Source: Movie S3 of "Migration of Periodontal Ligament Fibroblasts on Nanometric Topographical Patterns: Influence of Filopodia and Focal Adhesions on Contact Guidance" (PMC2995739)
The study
The authors culture primary human periodontal ligament fibroblasts, grown from tissue of extracted healthy teeth, on non-patterned surfaces or on surfaces with continuous or discontinuous nanogrooves made in photoresist on glass by laser interference lithography. They examine attachment, spreading, focal adhesions and migration.

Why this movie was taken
It is the discontinuous-nanogroove condition of the migration assay; companion movies show non-patterned surfaces and continuous nanogrooves. The pattern is 85 nm deep with 500 nm pitch, made by two laser exposures with the sample turned 90 degrees in between. Cells were seeded at 1,000 per cm2 and filmed at 37 °C and 5% CO2. Single panel, phase contrast, x10 or x20 objective (which one is not stated), no fluorescent marker. Images were taken every 5 min; 1 s of movie is 1 h of real time. If every image was kept, the 144 frames cover about 12 h. No clock or scale bar is visible, the time of the first frame after seeding is not stated, and the groove direction is not marked in the frames.

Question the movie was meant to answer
How do the fibroblasts change shape and move over time on discontinuous nanogrooves?

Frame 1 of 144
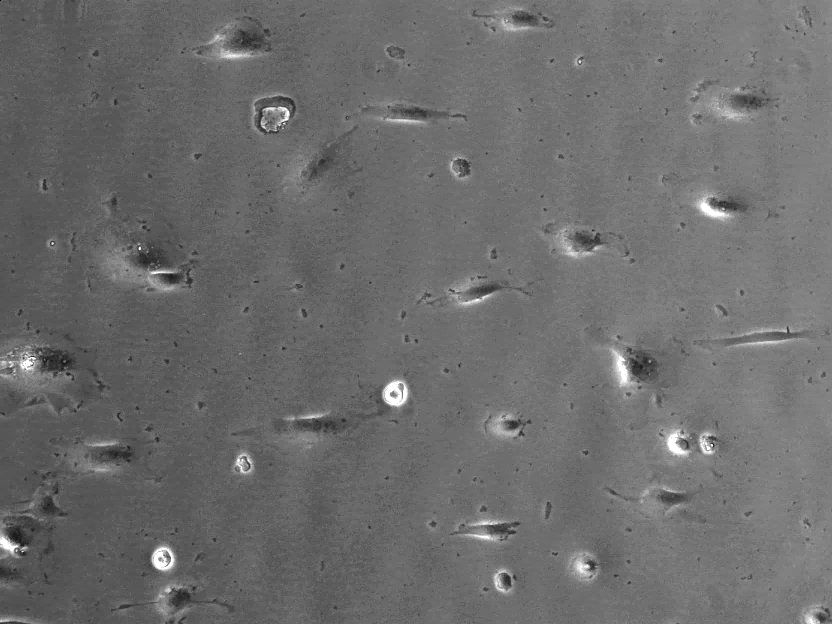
Periodontal ligament fibroblasts normally anchor tooth to bone, building and pulling on aligned collagen. In culture, such cells grip adsorbed matrix proteins through integrins, which cluster into focal adhesions coupled to contractile actin. They crawl by pushing out an actin-driven lamellipodium, anchoring it, then releasing and retracting the rear. Grooves can bias this cycle: on many ridged surfaces, adhesions and stress fibres mature best along the ridges, so cells elongate and travel that way (contact guidance). The experiment asks how far this guidance holds when the 85 nm deep grooves are interrupted.

Most cells here have already attached and spread, so filming starts after early adhesion. Many are spindle-shaped or drawn out into thin processes at opposite ends, and their long axes lie roughly parallel across the field. With so few neighbours touching, crowding is unlikely to explain this; the cells are probably reading the substrate, although the groove direction is not marked. Alignment is incomplete: one spindle lies obliquely, and several cells are broad or angular. A few compact, phase-bright round cells are poorly spread; they could be late attachers, mitotic or dying, which one frame cannot distinguish. Direction of migration cannot yet be judged either.

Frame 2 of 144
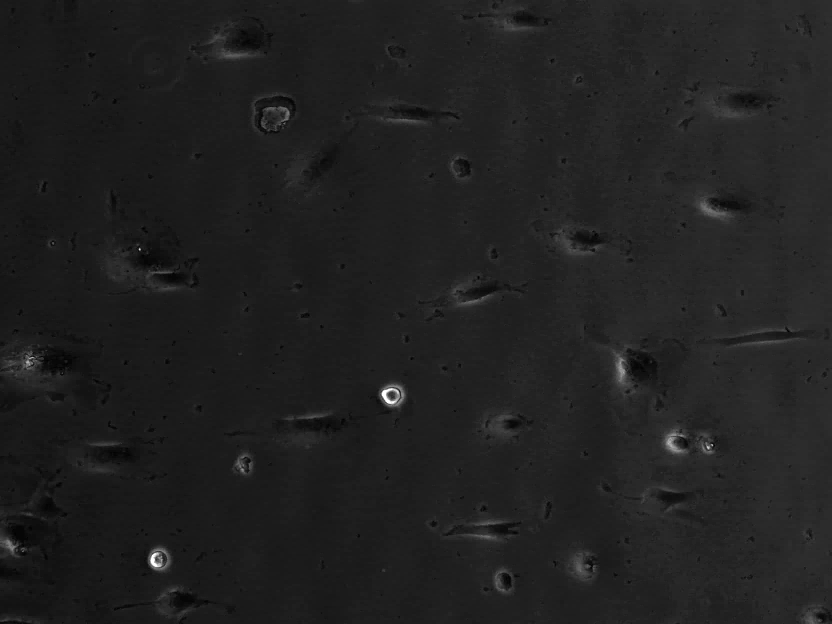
The fibroblasts mostly hold their positions over this roughly five-minute step, as expected for cells whose bodies advance only after new adhesions form and old ones release. The activity is at their ends: two spindles in the lower middle reach slightly further at their left tips, the one near the top extends one tip while drawing in the other, and the upper-middle spindle draws its right tip in a little. These small changes run along the cells' existing long axes, which fits actin-driven probing and local adhesion turnover rather than net migration, but one interval cannot show that they persist. The shared orientation is unchanged.

Two bright round cells shift slightly while nearby attached cells and debris stay put, so they are probably only loosely held and passively nudged; neither spreads or divides. The image is much darker, so the apparent loss of thin lamellae around the broad cells cannot be read as retraction.

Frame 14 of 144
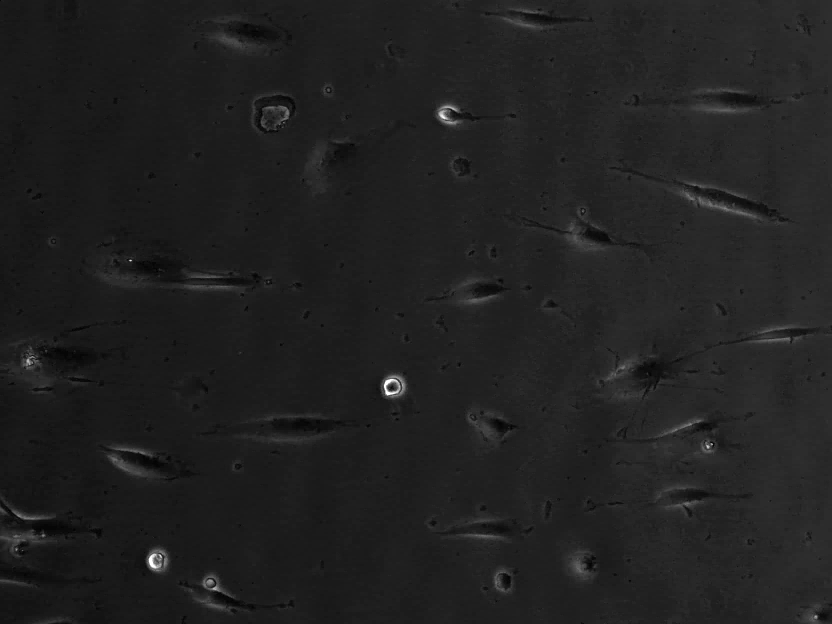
Over about an hour, the fibroblasts turn their probing into sustained elongation, mostly along the shared axis. Two cells on the right lengthen gradually at both ends from compact forms into long spindles, and the narrow cell beside the broad one on the left pushes a process steadily away from it. This is probably polarised protrusion stabilised by adhesions, consistent with guidance by the interrupted grooves.

Release is faster. The spindle at lower left first stretches, then pulls in its trailing end within about ten minutes as its body advances, as expected when rear adhesions yield to contractility. An upper-middle spindle collapses as quickly into a bright, rounded body with a thin process still attached; this could be rear release, partial detachment or mitotic rounding.

One round cell on the right spreads and elongates, revealing a viable late spreader; two other bright round cells do not. Guidance remains imperfect: the broad cell on the right sends thin processes in many directions.

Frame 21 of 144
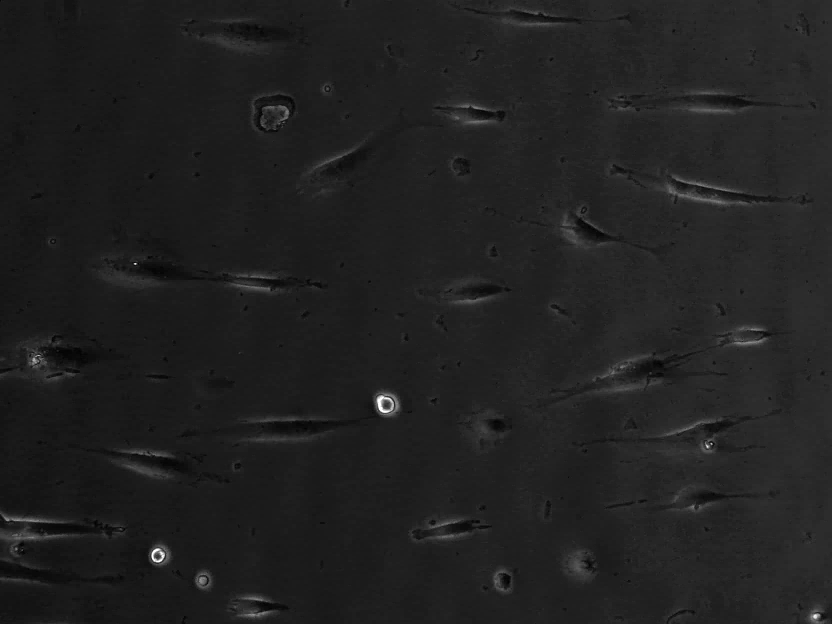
Several fibroblasts now complete the crawling cycle: slow stretching, abrupt release, then fresh spreading. The collapsed upper-middle cell shifts along its remaining process and re-forms a short spindle within about 15 minutes without dividing, so its collapse was rear release, not mitosis or lasting detachment. The lower-middle spindle, the right-hand spindle beside the broad cell and the lowest left cell each snap short within roughly one or two intervals, then begin to re-spread. Probably actomyosin tension builds in the stretched cell until adhesions at one end fail. The first two shift one way, the others the opposite way, so the pattern seems to set an axis of travel rather than a direction.

The broad cell on the right consolidates its many processes into a mainly bipolar shape, oblique to the shared axis; the broad upper-left cell also narrows obliquely. Polarisation and alignment are thus separable here, while one angular central cell becomes flatter and less polarised. The bright central cell stays round.

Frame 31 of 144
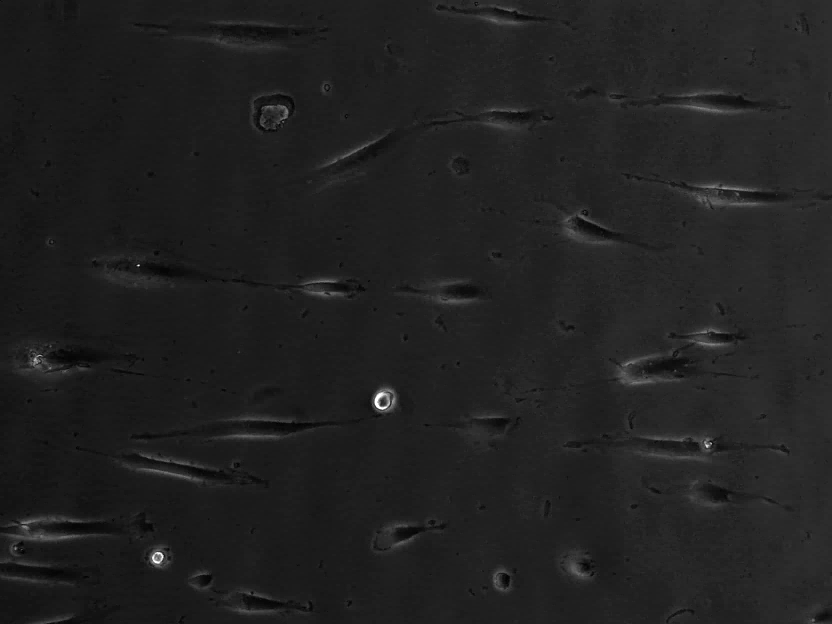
Contraction and re-spreading continue over these 50 minutes or so, and alignment to the shared axis improves. The small spindle on the right beside the broad cell contracts into a bright ball, then flattens into a single bipolar cell within about 20 minutes, again favouring tension-driven release over division. The topmost spindle also collapses and re-extends. The broad right-hand cell holds its long oblique process until the end, then retracts it within about ten minutes, leaving thin strands, probably retraction fibres still held by residual adhesions.

The angular cell below it straightens along the axis, the broad topmost cell on the left lengthens, and the flat central cell regains opposed processes. Probably, off-axis adhesions are lost more readily than those the pattern supports.

Two mid-field spindles glide toward each other, reinforcing an axis without a fixed direction. One small round body at lower left flattens into a short three-cornered shape. It stays much smaller than the spread fibroblasts, so it may be a late-attaching cell that has spread only slightly or a cell fragment. The bright central cell remains round.

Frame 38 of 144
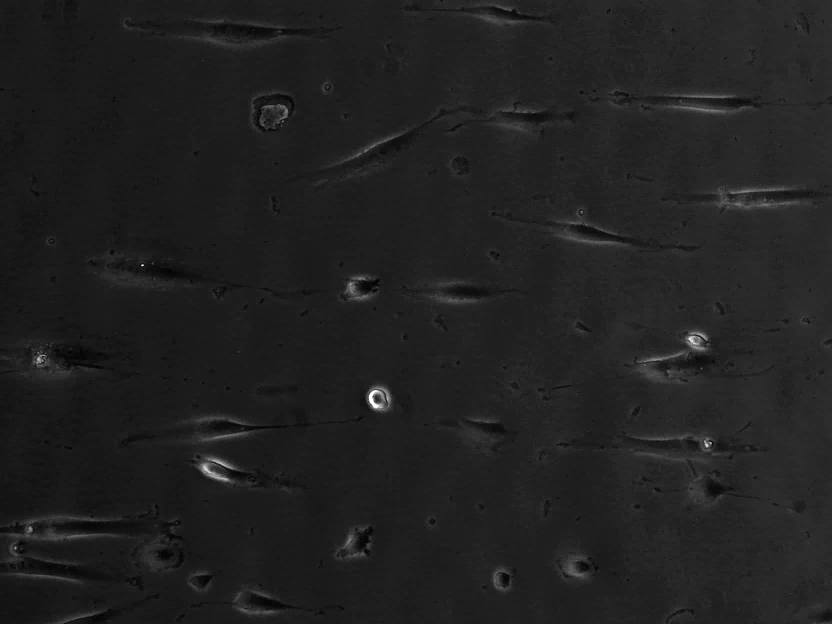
Stretch, release and re-spreading continue over about 35 minutes, with collapse again the fastest step. The lower-middle spindle shortens into a compact body within about one interval, then flattens again toward the left. The lower-left spindle draws in its thin tail, holds, then snaps its rear forward within one interval as its front keeps advancing rightward. The mid-field spindle loses its trailing process and stays compact with a ruffled front, while the small right-hand spindle balls up again. Repeated cycles in cells that do not divide favour tension outpacing rear adhesion.

The bright lower-left round cell flattens into a disc with a thin rim within about 20 minutes, revealing a viable late spreader nearly three hours into the movie. Its rim is nearly symmetrical, so integrin-dependent spreading probably precedes polarisation by the grooves.

The short angular cell at upper right becomes a long, nearly aligned spindle. Guidance remains partial: the upper-middle cell keeps its oblique body, and the lower-right cell becomes star-shaped.

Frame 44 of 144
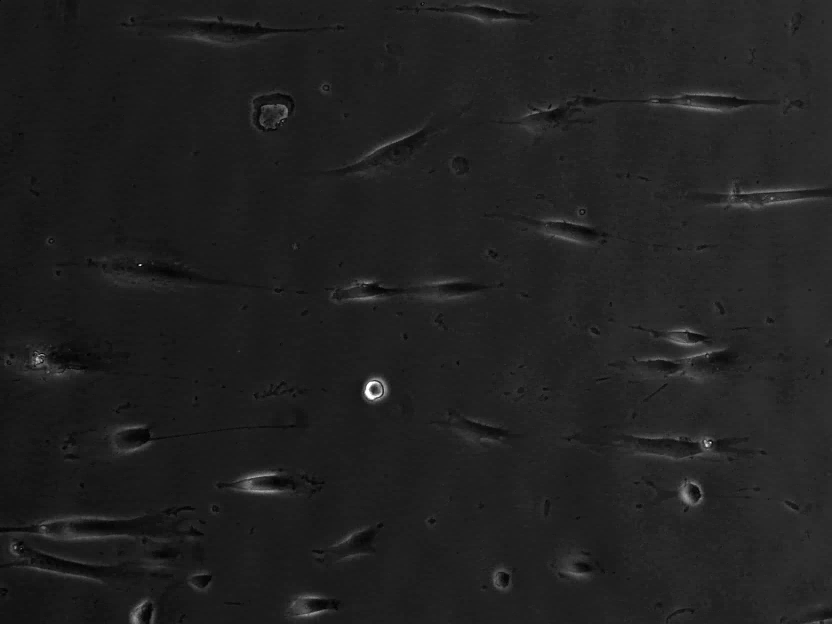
Over about 30 minutes, the fibroblasts keep crawling mostly along the shared axis in both directions. One left-hand spindle glides leftward behind a broadening front, drawing its rear into a long thin tail whose tip only creeps after it, so rear adhesions probably slip or turn over while tension stays below the breaking point. Its neighbour travels rightward and snaps its tail within about one interval. The mid-field spindle right of centre loses its long right process within about ten minutes, leaving fragments on the substrate, and the star-shaped cell balls up in the last interval with retraction fibres around it.

The lower-left disc loses its symmetry within about 15 minutes and elongates along the axis, strengthening the idea that guidance acts after initial spreading. The small right-hand ball again re-forms a spindle.

Two pairs now meet end to end, mid-field and at upper right, without visible repulsion yet. The upper-middle cell stays oblique; the bright central cell stays round.

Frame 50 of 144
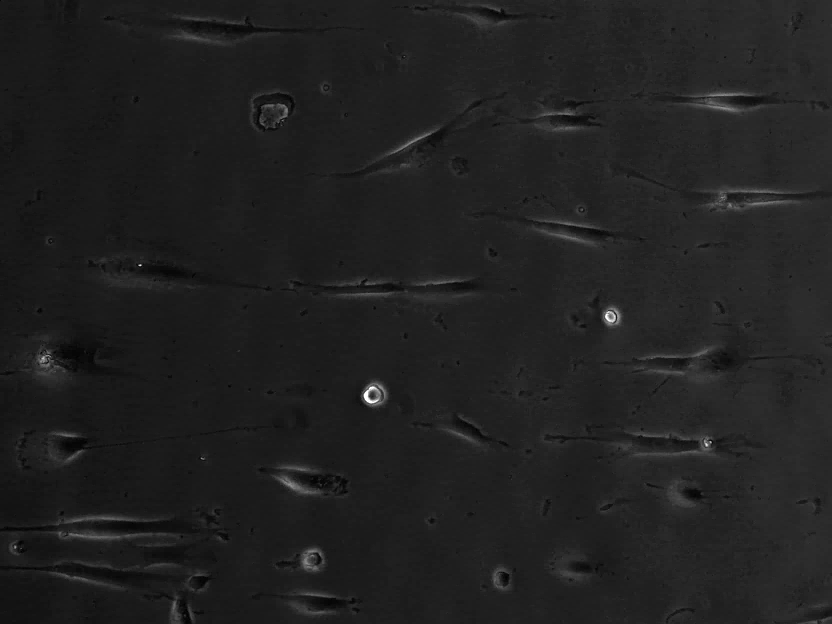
The fibroblasts keep stretching and releasing along the shared axis. The leftward crawler on the left spreads a broad lamella and advances steadily, while its rear tip follows more slowly, so the tail thins without snapping; some adhesions there probably still hold. Below it, a rightward crawler drops its tail within about one interval behind a ruffled front. Collapse is again abrupt in the last interval: the small oblique cell near the bottom rounds up, and the small right-hand spindle becomes a ball displaced leftward. Neither shows division, although mitotic rounding is still possible. The star-shaped cell's ball flattens within two intervals, confirming it stayed viable.

The mid-field pair keeps its end-to-end contact while its left member lengthens away, almost reaching the next cell's tail. This could be contact-biased protrusion or simply groove-guided extension. At upper right, the paired cell's oblique process gives way to an aligned spindle. The upper-middle cell lengthens obliquely, so guidance remains partial.

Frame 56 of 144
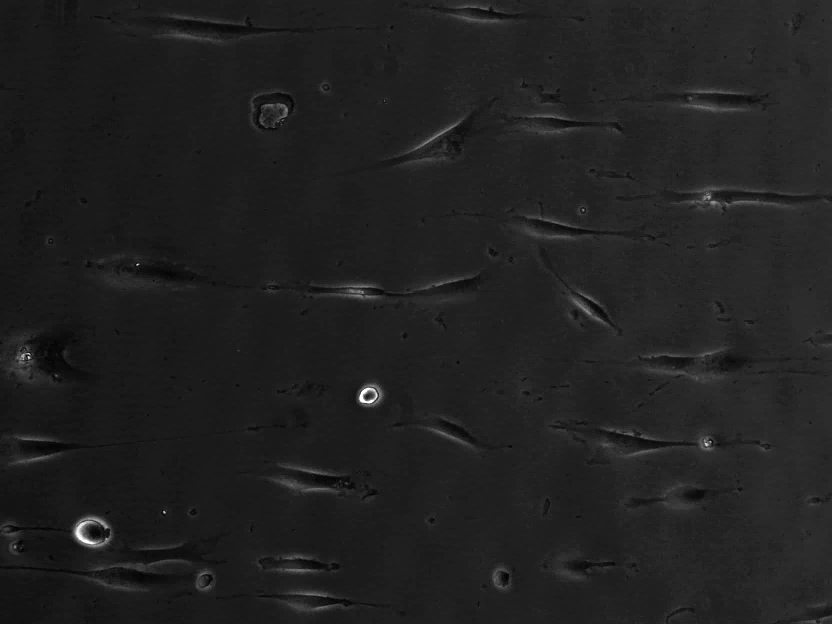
The large lower-left spindle rounds up in a way unlike the earlier collapses. It draws in its right end over several intervals, about 20–25 minutes, becoming a big, smooth, bright ball still tethered by a thin process. Gradual, orderly rounding suggests mitotic entry, when cells degrade the integrin activator kindlin and so dismantle focal adhesions (PMC9106588), but no division is visible yet; rear release or detachment remains possible.

By contrast, both cells that rounded earlier re-spread within about one interval as single cells, so theirs was not division. The small bottom cell becomes an aligned spindle, but the right-hand one lengthens obliquely, so the pattern biases the axis without dictating it. Elsewhere, the far-right spindle loses its oblique process within about one interval while an aligned one persists, again suggesting weaker off-axis anchorage. The small flattened body at lower left is drawn out by a passing neighbour and then rounds up again, so its attachment was weak.

The star-shaped cell regains two opposed processes. The leftward crawler reaches the field edge with its tail still unbroken, which shows how much stretch a rear attachment can tolerate.

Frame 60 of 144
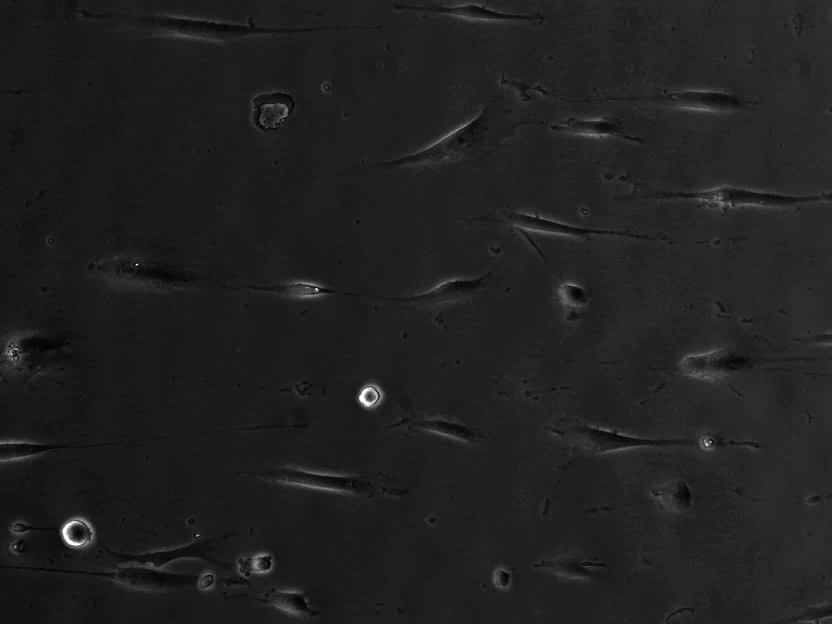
The large lower-left cell stays rounded over these 20 minutes, becoming more spherical and edging toward its remaining tether. Holding round this long, unlike neighbours that begin re-flattening within an interval or two, strengthens the case for mitosis, but it has not divided.

Elsewhere, release dominates. The oblique right-hand spindle balls up within one interval and only slowly begins to flatten; its former front process stays behind as an oblique strand anchored beside the spindle above, so its front held when its cell body let go. An aligned spindle at upper right collapses just as fast, shifts rightward and re-spreads along the axis. The broad right-hand cell drops its left process and advances behind a wide front, while a small aligned spindle near the bottom snaps leftward. Aligned adhesions therefore fail too, so the pattern probably steers re-spreading as much as it protects attachments.

The left member of the mid-field pair glides its body leftward, drawing its link to its partner into a thread. Contact evidently neither stops it nor triggers quick separation. The long tail of the leftward crawler still holds.

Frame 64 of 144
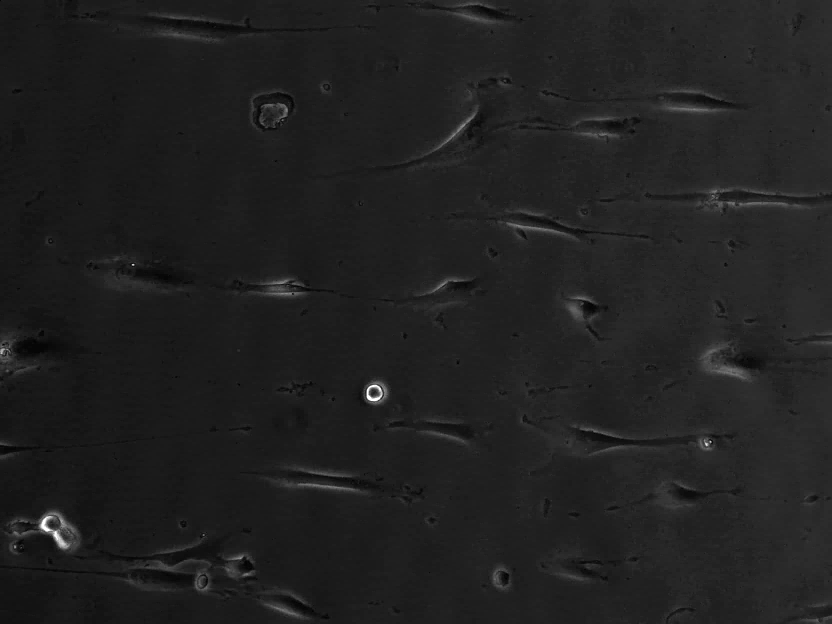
The large lower-left cell divides, confirming that its slow, orderly rounding was mitotic entry. It stays spherical at first, elongates, and then pinches into two lobes within about one further interval, roughly 40 minutes after rounding. This speed fits anaphase elongation followed by an actomyosin furrow. The daughters are still touching, and both remain bright and unspread. They separate steeply oblique to the shared axis, about 45–75 degrees off it, even though the mother was aligned, so in this one division the pattern did not strictly set the cleavage plane. The mother's old tether stays with the upper daughter and thickens as the furrow forms, probably as a residual adhesion that could guide its re-spreading.

Elsewhere, the oblique strand between the small right-hand ball and the spindle above disappears within one interval, leaving a short rod beside the spindle, so this off-axis attachment also yields. The spindle meanwhile extends along the axis, and the star-shaped cell becomes an aligned spindle. The freed ball instead re-spreads as a three-cornered cell, so re-spreading is not always guided. The leftward crawler's tail tip creeps inward without an obvious snap, suggesting gradual adhesion release.

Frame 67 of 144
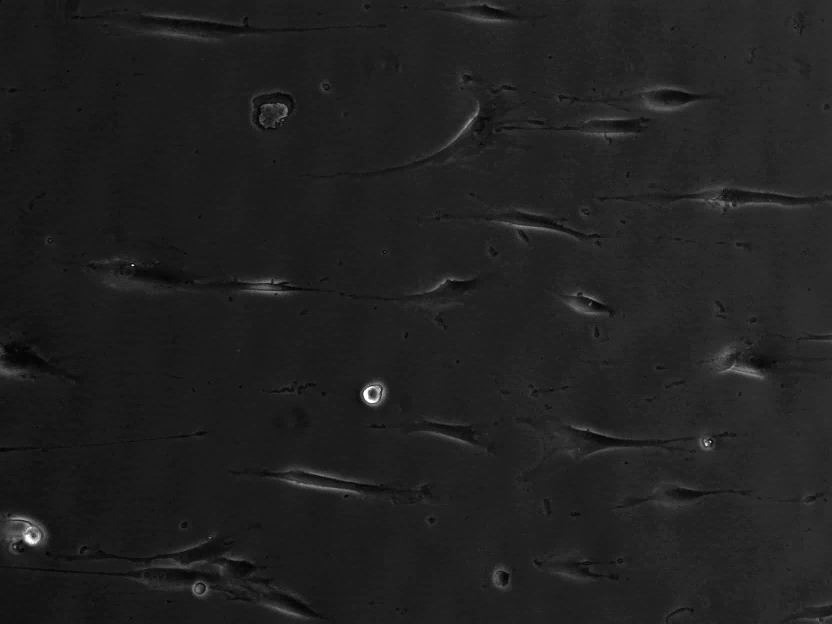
The two daughters now leave mitosis at different speeds. Within one interval the upper daughter re-spreads leftward along the mother's old tether into a body nearly parallel to the shared axis, while its sister stays round and bright and is carried left behind it. In other cells, daughters also re-spread along retraction fibres that preserve the mother's interphase shape (PMC7614879). Here the retained tether probably offers ready adhesion sites, restoring alignment despite the oblique division; an intercellular bridge may be towing the sister, but none is resolved.

Release continues along the axis. The upper-right spindle shortens at both ends within one interval, and the spindle below and left of it pulls in its right process, leaving fragments, as its left end extends. The leftward crawler's tail tip slides in unevenly but never snaps, supporting gradual adhesion turnover. The small three-cornered cell loses its lower process and becomes a short, still oblique spindle.

The bright central cell turns slightly irregular but does not spread.

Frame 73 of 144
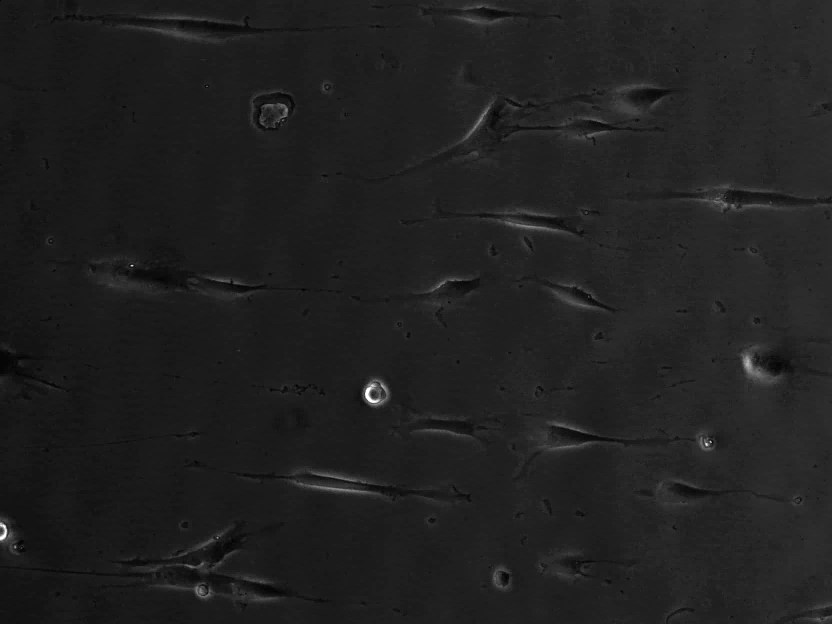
The fibroblasts spend this half hour mostly re-extending and sliding, with one abrupt collapse. The broad right-hand cell rounds up within the last interval and shifts right. Rear release fits this speed better than the slow rounding seen before the division, but mitosis remains possible. The small right-hand cell lengthens into a bipolar spindle that stays oblique, so polarisation again outruns alignment.

Other rears slip instead of snapping: the upper cell of the lower-left cluster draws in its left end over about 25 minutes as a broad front forms up and right of it, off the axis. Part of that front is probably a second cell, which has crawled in from the right and now overlaps it. The leftward crawler's tail fades on its cell-facing side while its tip hardly moves, so it may now be a stranded strand.

Contacts increase without obvious repulsion: both upper-right spindles reach the upper-middle cell, and the mid-field pair's left member slides against the cell ahead. The round daughter drifts steadily out of view, still unspread; towing by its sister remains a guess.

